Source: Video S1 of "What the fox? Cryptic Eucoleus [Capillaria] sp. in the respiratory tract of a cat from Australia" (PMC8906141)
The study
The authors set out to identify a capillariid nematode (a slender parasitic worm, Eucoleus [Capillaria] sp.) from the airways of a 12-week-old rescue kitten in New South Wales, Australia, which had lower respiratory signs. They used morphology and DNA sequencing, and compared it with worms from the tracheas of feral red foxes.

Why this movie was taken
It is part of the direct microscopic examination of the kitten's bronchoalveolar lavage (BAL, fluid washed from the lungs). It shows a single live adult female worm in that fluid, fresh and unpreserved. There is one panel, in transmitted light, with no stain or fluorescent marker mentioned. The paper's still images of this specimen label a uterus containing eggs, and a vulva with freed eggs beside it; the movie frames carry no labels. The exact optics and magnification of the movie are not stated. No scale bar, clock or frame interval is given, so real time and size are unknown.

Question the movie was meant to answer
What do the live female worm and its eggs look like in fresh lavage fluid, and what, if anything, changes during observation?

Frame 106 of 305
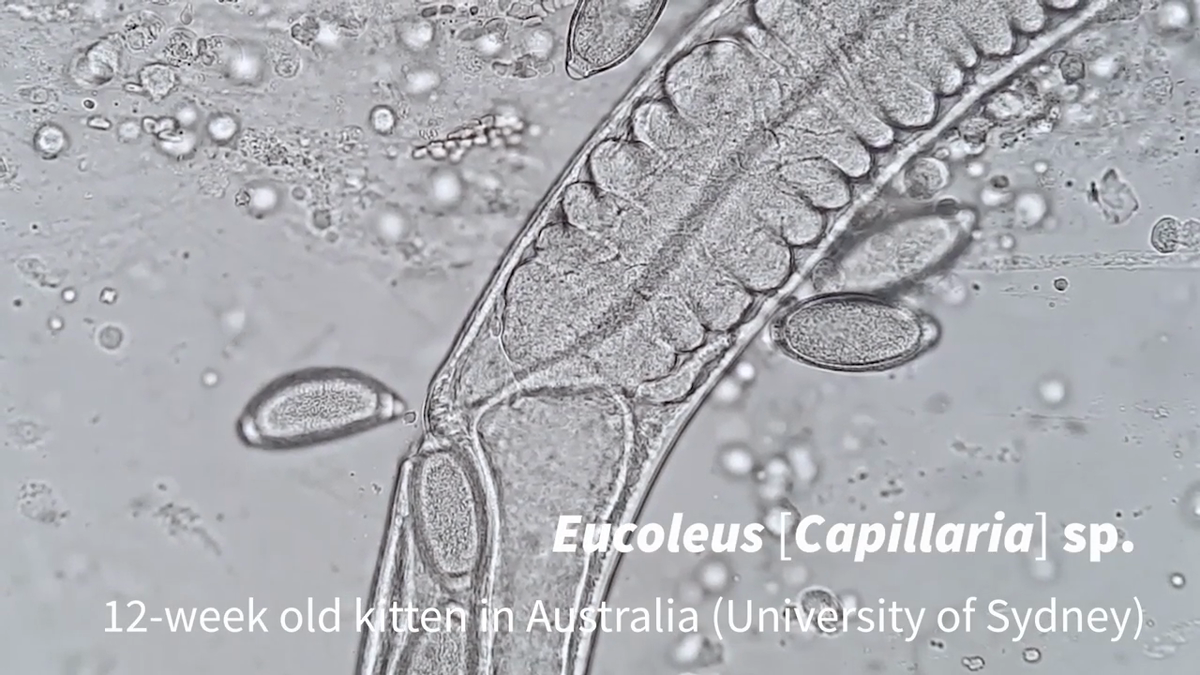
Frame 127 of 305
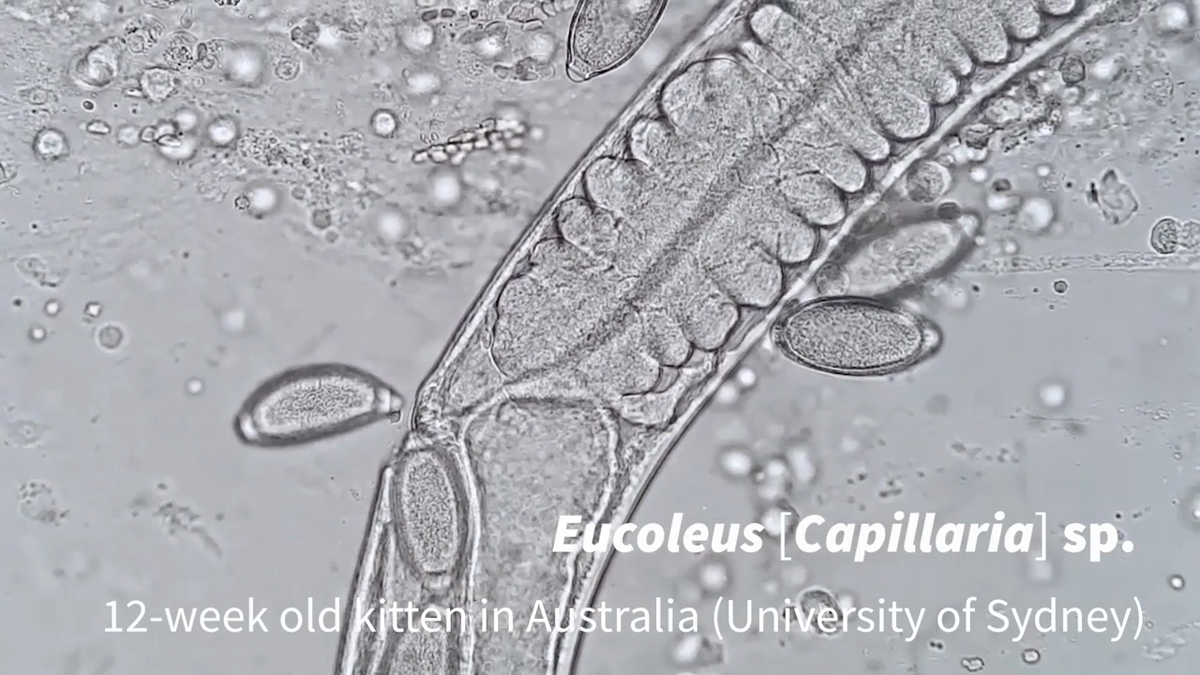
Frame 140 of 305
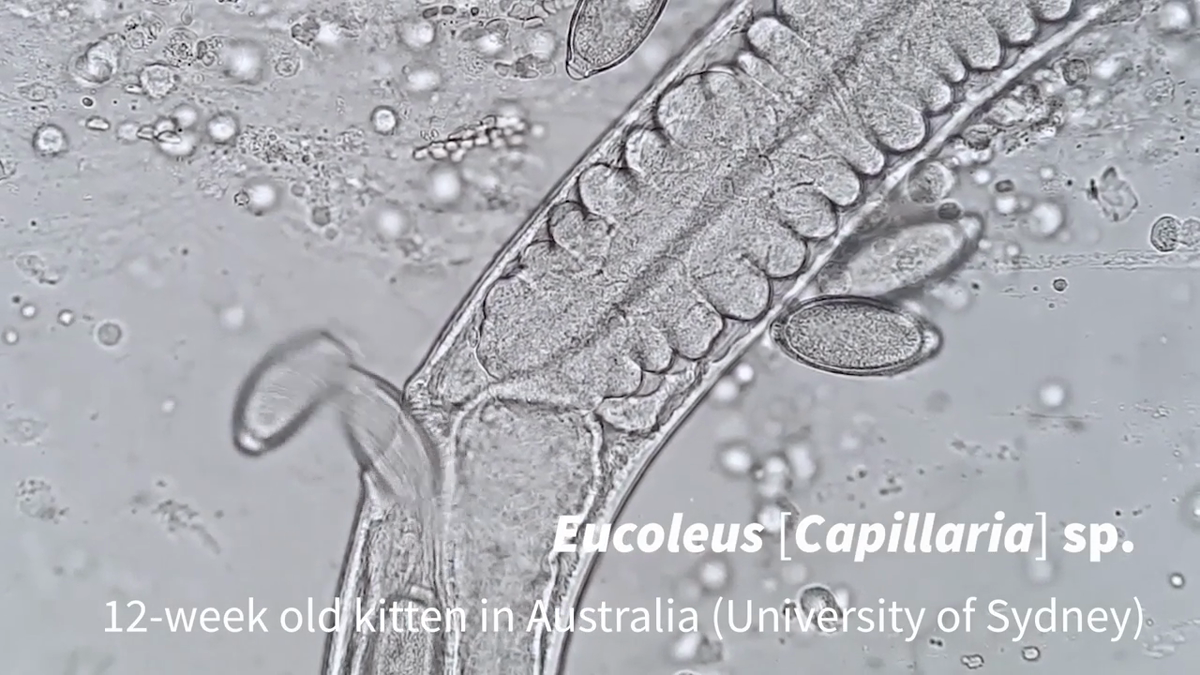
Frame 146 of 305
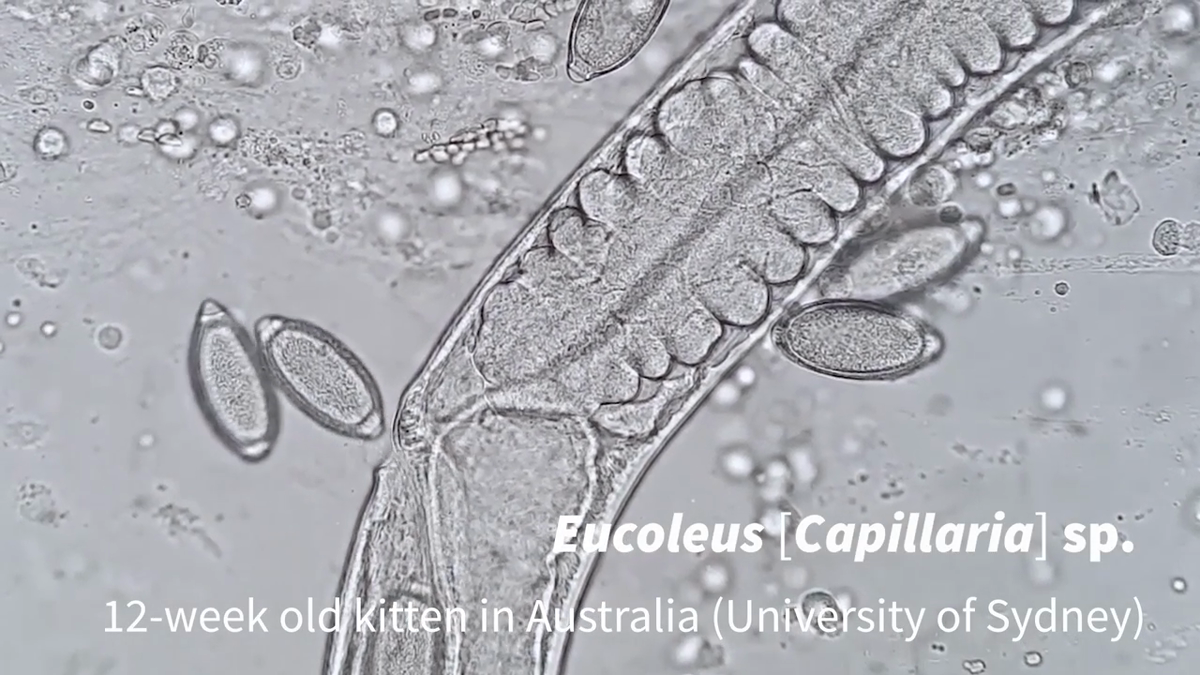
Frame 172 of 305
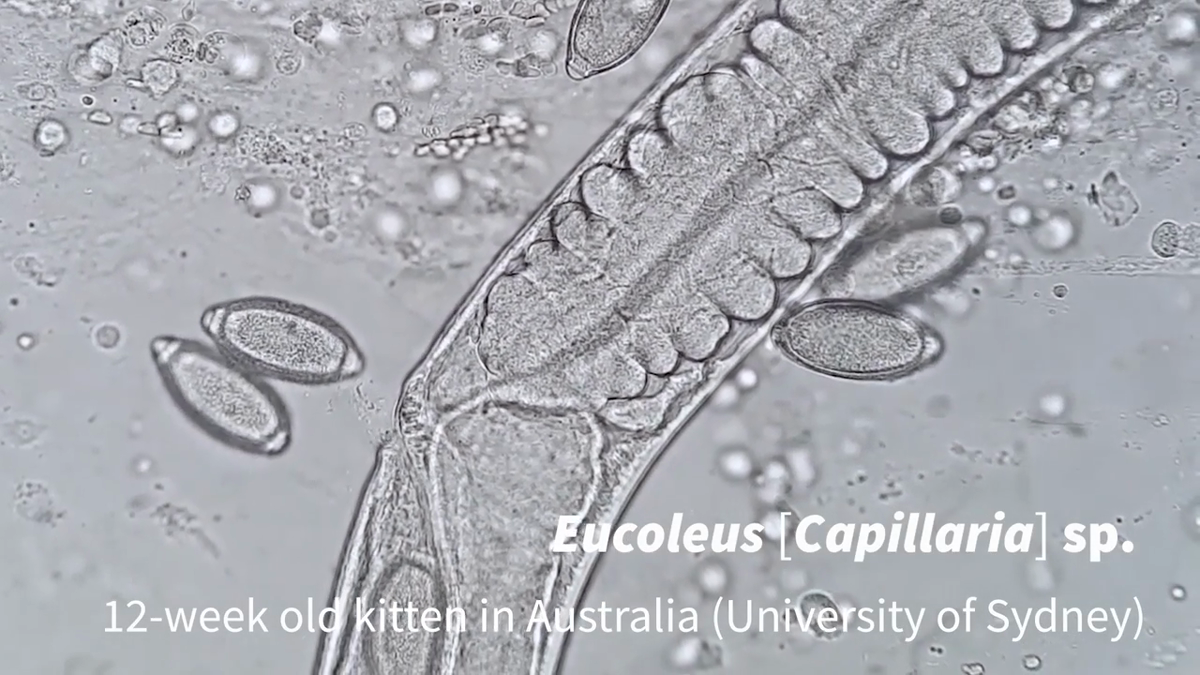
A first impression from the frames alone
A pre-loaded egg creeps forward, then snaps out through the vulva. Seen: the leading egg sits in the vulval gap without advancing for about 120 frames. It then gains slowly on the rear lip, tilts outward, and is outside within a few frames, stopping almost at once beside the older egg. Inference: force builds behind an outlet that resists and then yields, rather than a steady peristaltic push. A live laying in lavage fluid also means that some free eggs in a lavage sample may be laid after collection. Frame 140 shows blurred, overlapping positions, so peak speed cannot be read.

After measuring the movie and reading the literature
Worm egg creeps out, then pops free
In the one egg-laying filmed, a live lungworm holds an egg in its birth opening, the egg slides out faster and faster as the worm shifts its body, and it pops free as its widest part clears the opening and the rim closes behind it.

This is one laying by one worm (1 of 1), with no clock and no second movie. Its course is clear; its cause is untested.

For 110 frames the leading egg sits in the vulval gap, fixed to the rear lip to about half a pixel. From about frame 119 the body near the vulva shifts sideways and the egg begins to gain on the lip. Its advance accelerates smoothly, doubling about every four frames, for 49 px up to frame 139, though tracking is least certain in the last three frames. It then moves about 85-90 px in two frames, swings the older egg aside and brakes over about ten more. "Creeps then snaps" is right, with two corrections: the creep is continuous acceleration rather than a stall that gives way, and the stop is not instantaneous.

Read by eye, the gap widens as the shell is driven in, then narrows sharply. I re-tested the closure with four more tracks. All five show the rear lip stepping inward by 9-11 px at frame 141 while the wall behind hardly moves. Against this, the vertical part is inconsistent, match scores are weak at that moment, and a step of 18 px of unknown cause occurs later. The fastest movement falls as the widest part of the egg clears the lip. The simplest reading is a tapered body pushed through a resisting ring that closes behind it. Whether closure propels the egg or merely follows it cannot be decided.

The source of the push is also open. The space between first and second eggs grows, but tracks of the second egg disagree (about 16 px advance forward in time, within 3 px backward), so some pushing by the egg column is possible during the creep. Muscular opening with internal pressure, coverslip compression, the fluid and the body shift remain rivals. There is no cut or field jump.

The source paper says that the worm laid eggs during examination and that these were further present in the lavage, so the practical inference is in print. Fig 1D appears to show the same field with an egg waiting in the same place and none on the left, suggesting another laying on the slide. Figs 2, 3 and the graphical abstract add nothing on laying. The nearest known work, in C. elegans, already holds that vulval opening and internal pressure release the egg, and that coverslip pressure can expel eggs. What is left is a single descriptive case in a capillariid.

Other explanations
1. ACTIVE OPENING by vulval muscle with pressure doing the pushing (C. elegans model). For: published there. Against: no clear opening ahead of the egg, but order is unresolved. About 0.3.
2. PERISTALTIC or COLUMN PUSH. As sole cause about 0.05: speed rises from under 1 to about 43 px/frame on average, and the next egg stays behind as the gap between them grows. But a partial role is NOT excluded: the second egg's forward track rises about 16 px over frames 118-141, while the backward track stays within 3 px; the caption crosses its tip. It may have followed during the creep. My earlier statement that the column is not what pushes was too strong.
3. COVERSLIP PRESSURE, UNNATURAL FLUID or BODY BENDING as trigger. Coverslip pressure expels eggs in C. elegans. Against a sudden tap: no field jump. Steady compression or the body shift stay possible, about 0.3 as a contributor. Later bending without a laying is a weak control, as no egg was then in the outlet.
4. CUT, BLENDING or SPEED CHANGE. A cut is under 0.03. Smoothing blurs frame 140 but cannot make the displacement. Edited playback speed cannot be excluded.

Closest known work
Nearest opened: PMC12633729 (C. elegans, passages read): muscle opens the vulva and a high-inside hydrostatic pressure gradient powers egg release; expulsion duration measured. Same idea of internal force and a gated outlet; differs in species, and has direct muscle and osmotic tests. What is left as new: one frame-by-frame course (wait, accelerating creep, fast exit, lip closure) in a capillariid.
PMC8906141 (source, opened): same event, no mechanics.
PMC12714348 (C. elegans, passages read): laying takes 2-4 s per event; coverslip pressure triggers expulsion. Same caveat, other species.
PMC5142809 (C. elegans, passages read): strong vulval contractions drive release; circuit activity phased with body bends. Parallels the body shift; other species.
PMC12299413 (passages read): C. aerophila eggs in cat lavage; no live laying there.
PMC3536987 (not opened, abstract only): Capillaria obsignata eggs in intact females, embryonation only.
Searches 9-11, 15, 16, 20-22 and 28 found no trichuroid expulsion mechanics; open-access titles and abstracts only.

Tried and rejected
Splice or blend at frame 140: rejected. Field jump: rejected. Body rotation as the source of the advance: rejected, lip and wall offset changes by about 2 px against 49 px. A 15 px lip jump: narrowed to a 9-11 px inward step. Independence from the egg queue: withdrawn, because forward and backward tracks of the second egg disagree. Tracking through 139-141 with the pre-laying template failed (0.60 to 0.31). The front lip as tracked in a check was unreliable late (score 0.58-0.77 at 133-138). Three boxes in a check were misplaced and not used.

